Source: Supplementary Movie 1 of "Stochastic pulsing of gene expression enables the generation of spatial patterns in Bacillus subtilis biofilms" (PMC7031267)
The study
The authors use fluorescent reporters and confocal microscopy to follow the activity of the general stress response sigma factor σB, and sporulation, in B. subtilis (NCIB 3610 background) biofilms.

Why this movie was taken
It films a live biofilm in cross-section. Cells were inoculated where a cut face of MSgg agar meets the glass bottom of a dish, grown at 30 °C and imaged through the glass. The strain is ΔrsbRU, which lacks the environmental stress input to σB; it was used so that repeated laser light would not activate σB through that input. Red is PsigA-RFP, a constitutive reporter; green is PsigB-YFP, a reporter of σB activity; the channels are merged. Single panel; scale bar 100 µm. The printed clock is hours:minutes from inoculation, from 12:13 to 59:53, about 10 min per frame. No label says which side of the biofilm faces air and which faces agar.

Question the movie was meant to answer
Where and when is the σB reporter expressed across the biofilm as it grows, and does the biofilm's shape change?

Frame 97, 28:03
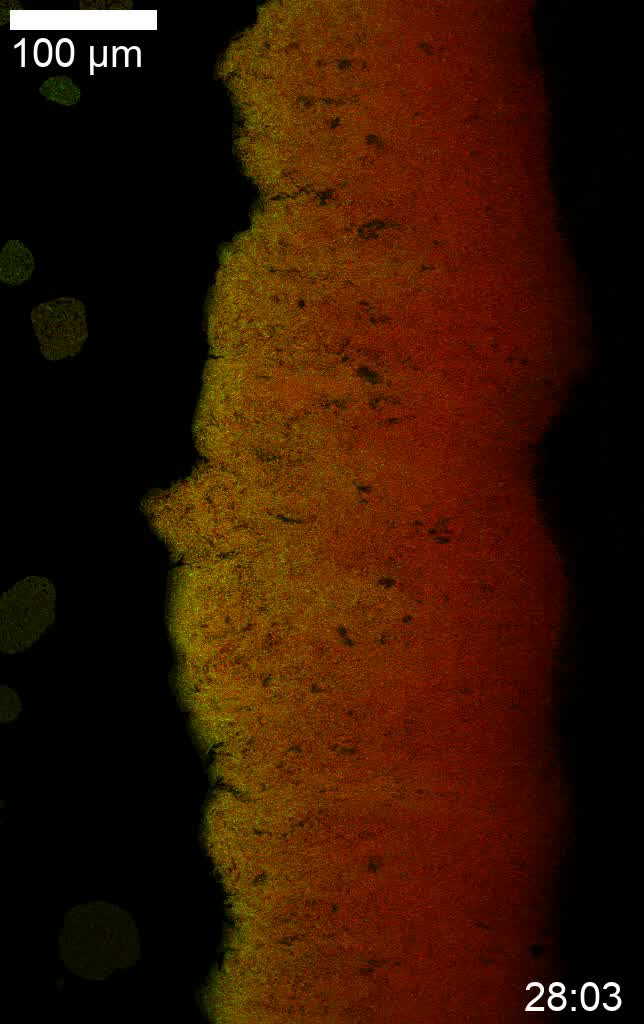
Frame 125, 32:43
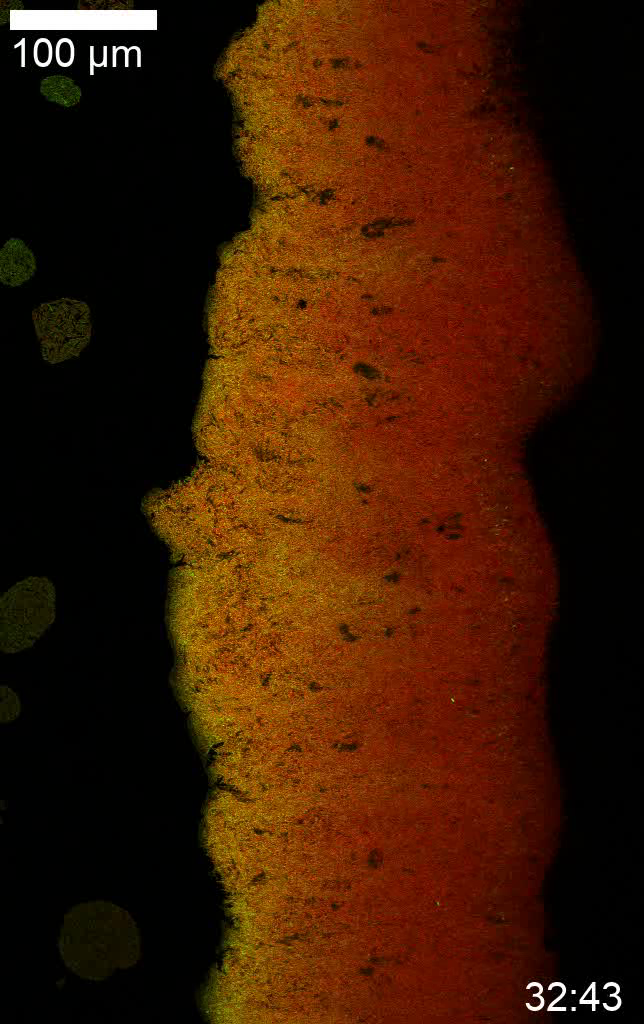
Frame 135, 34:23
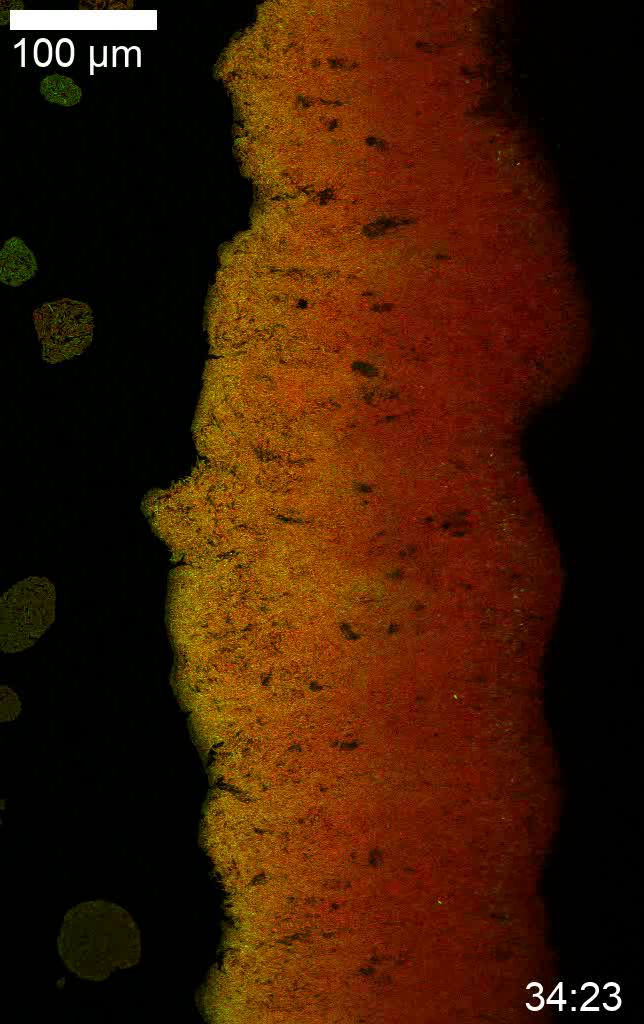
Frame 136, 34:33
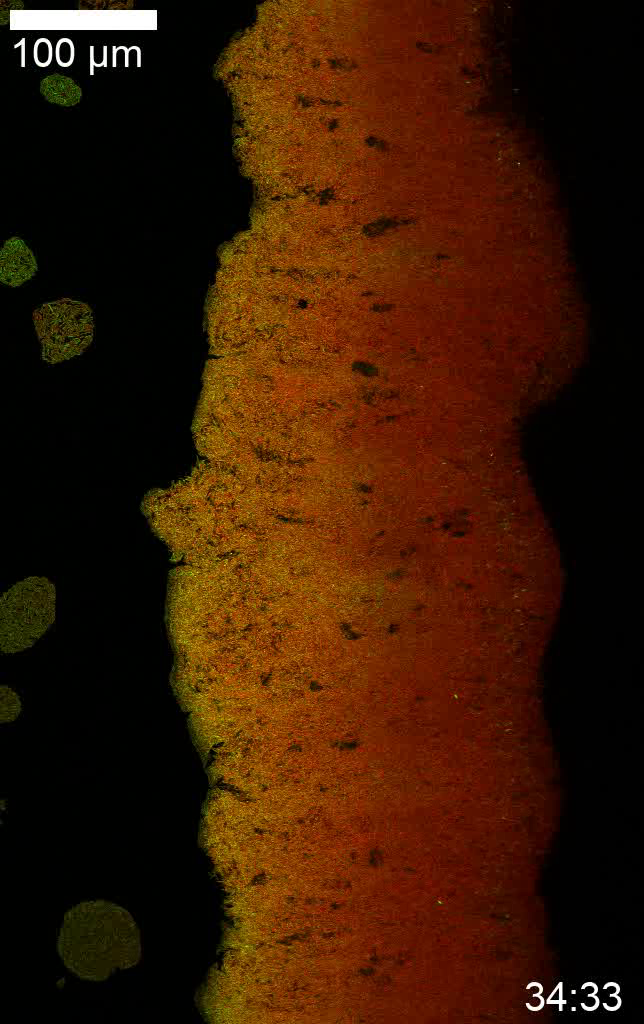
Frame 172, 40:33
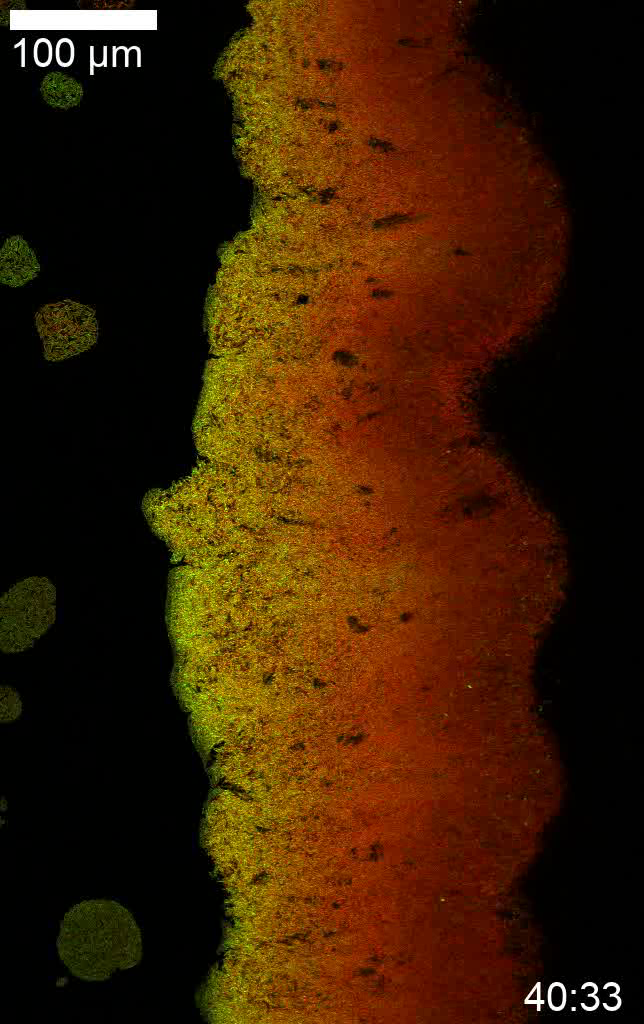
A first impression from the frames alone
Two-stage instability: one face creases into a cusp for about 18 h before the whole layer bends. Seen: the smooth face indents from about 24:33 and sharpens into a notch while the lobed edge behind it stays fixed. Only from about 43:00 does that edge bow outward, as the notch deepens fastest. Established: a compressed soft layer can form a surface crease, which does not require the opposite face to move, whereas plate-like buckling displaces both faces together. Inference: growth continued in the smooth half after the lobed half had stopped, so a swelling skin on a stiff, arrested layer could crease first and bend the full thickness only later. This is more specific than simple buckling and would give the fold a biological origin in the growth difference between the two halves.

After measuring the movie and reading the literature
Biofilm wrinkle moves inside before air surface bulges
In a filmed slice of one bacterial biofilm, two of four dents in the agar-facing side became full wrinkles, and in both the middle of the layer was already moving towards the air many hours before the air-facing surface bulged.

What cannot be settled comes first. There is one movie, one plane against glass, no z-stack, no death stain and no mutant, so cause and three-dimensional shape are untested. One check also overturned my own earlier reading, that the motion starts at the underside: it is earliest in mid-layer.

The first reader's description of the margins holds. At the main notch the smooth face retreats from 24:23, and the lobed face stays flat to 0.3 px until 43:43, then bows by about 23 µm, near the time of fastest deepening (44:33). Nothing drifts. Of four indentations, two follow this order, one of them cut by the frame edge; in the other two the lobed face never bows.

The paper's supplement identifies the sides: sigmaB-bright is air, so the notch is a cavity on the agar side, ordinary wrinkle geometry. Stills in Supplementary Fig. 8 show, to my eye, gaps beneath nearly flat air faces, so a one-sided stage probably exists elsewhere.

The proposed mechanism is only partly supported. The agar-facing half does go on thickening after the air-facing half has stopped. Over a wide span the mid-layer even shortens by 2-3%, which favours mild compression. But across the notch itself strain is slightly positive until about 33 h, and texture there moves outward while the dim edge retreats over it. A bulge tip fades in place and the notch re-forms about 50 px away. Cells are lost or leave the plane; I cannot say which.

Nor does the layer wait until 43 h. At the main notch mid-layer material reverses towards air at 32:33, or 35:53 if tracking is restarted at frame 124; the air side follows at 43:13, a lead of 7-11 h. Every row tracked in the two full indentations (5 of 5) is mid-first, while three control rows show no mid-layer motion. Meanwhile the air-facing half is squeezed in thickness, and a bending strain pattern appears near the notch, weaker over wider spans. The lobed half is therefore not a rigid plate.

I put about 60% on this order being true of the fold and not of the plane. The nearest paper opened is the V. cholerae wrinkling and delamination study; swelling-driven wrinkling is known in B. subtilis. Asally 2012, on cell death and wrinkles, could not be opened. What remains new is the time order through the thickness in two of four indentations of one biofilm: a modest new case of a known kind.

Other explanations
1) First reader's crease: compressed smooth skin folds on a stiff arrested half; full thickness bends only after 43 h. For: one-sided early dent; unequal growth is real (frame 71 to 126, mid and agar-side bands +17 to +30% at rows 250, 580, 640, except x=280-350 at +4 to +6%; air-side band -1 to +5%); over the wide span rows 180-700 the mid-layer does shorten by 1.7-2.6% by frame 126, and rows 320-580 at x=455 by 1.2%, so mild compression exists. Against: locally across the notch strain is positive then (+4.6% at x=420, +1.5% at x=455, rows 320-480); texture behind the notch moves outward; mid-layer moves 7-11 h before the air face; the 'stiff' half thins 20-40% and stretches. As stated ~15%; a version with mild wide-span compression is not excluded.

2) Cells lost or dying at the underside. For: edge retreats over texture that does not retreat; bulge tip fades in place; the 'low' indentation deepens with no consistent inward tracks. Against as whole cause: material moves up to 98 px at the main notch. Contributor to the first stage ~45%; untested, no death stain.

3) Out-of-plane: peeling from glass or a ridge tilting through focus. For: single plane; rim blurred early, sharp later. Against: tracks are continuous; air face flat to 0.3 px. Main cause ~20%, contributor ~40%; untested, no z-stack.

4) Drift, display or segmentation artefact: <3%.
Contributor figures overlap the main causes.

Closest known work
Nearest opened: PMC6453567 (passages), V. cholerae biofilms wrinkle then delaminate because a growing film is held by a non-growing substrate; trilayer model with a soft residual layer. Same: sequential instability, separation on the agar side. Differs: species; imaged from top and side; instabilities within 2 h at the periphery; no tracking through the thickness in the passages read. It cites Asally 2012 for localized cell death at the biofilm centre, close to rival 2; I could not open Asally, so that paper may hold part of this.
PMC12934947 (passages): B. subtilis wrinkling from PGA swelling plus EPS elasticity, OCT cross-sections at fixed times; no order through thickness seen.
PMC7823598 (passages): channels at the B. subtilis biofilm-agar interface, mature colonies; no fold kinetics seen.
PMC13524836 (passages): gel pressure ejects B. subtilis cells; not wrinkling.
PMC10336752 (abstract only): creases in soft solids.
Left as new: the time order smooth margin, mid-layer, air face in a live B. subtilis wrinkle, 2 of 4 indentations in one movie.

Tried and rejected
My own first reading, that inward motion starts at the underside and crosses to air: rejected, since x=420-490 reverses after x=350-385 in the main notch. One continuously sharpening cusp: rejected. Drift, duplicates, threshold choice: bounded. Strong local compression before ~33 h: not found, though wide-span shortening of 1-3% is there. Lower two indentations as repeats: 'low' shows no consistent inward motion, 'bottom' only weak mid-layer motion from frame ~200 and no outward bow. Isolated crossings at x=245 in frames 92-112 ('bottom', one control row) and one at 'low' x=280 mark the noise of the 2 px threshold and are not used; 'bottom' y=920 x=245 also crosses 4 px. Rim tracks often lost and not relied on. Other movies: no fold.

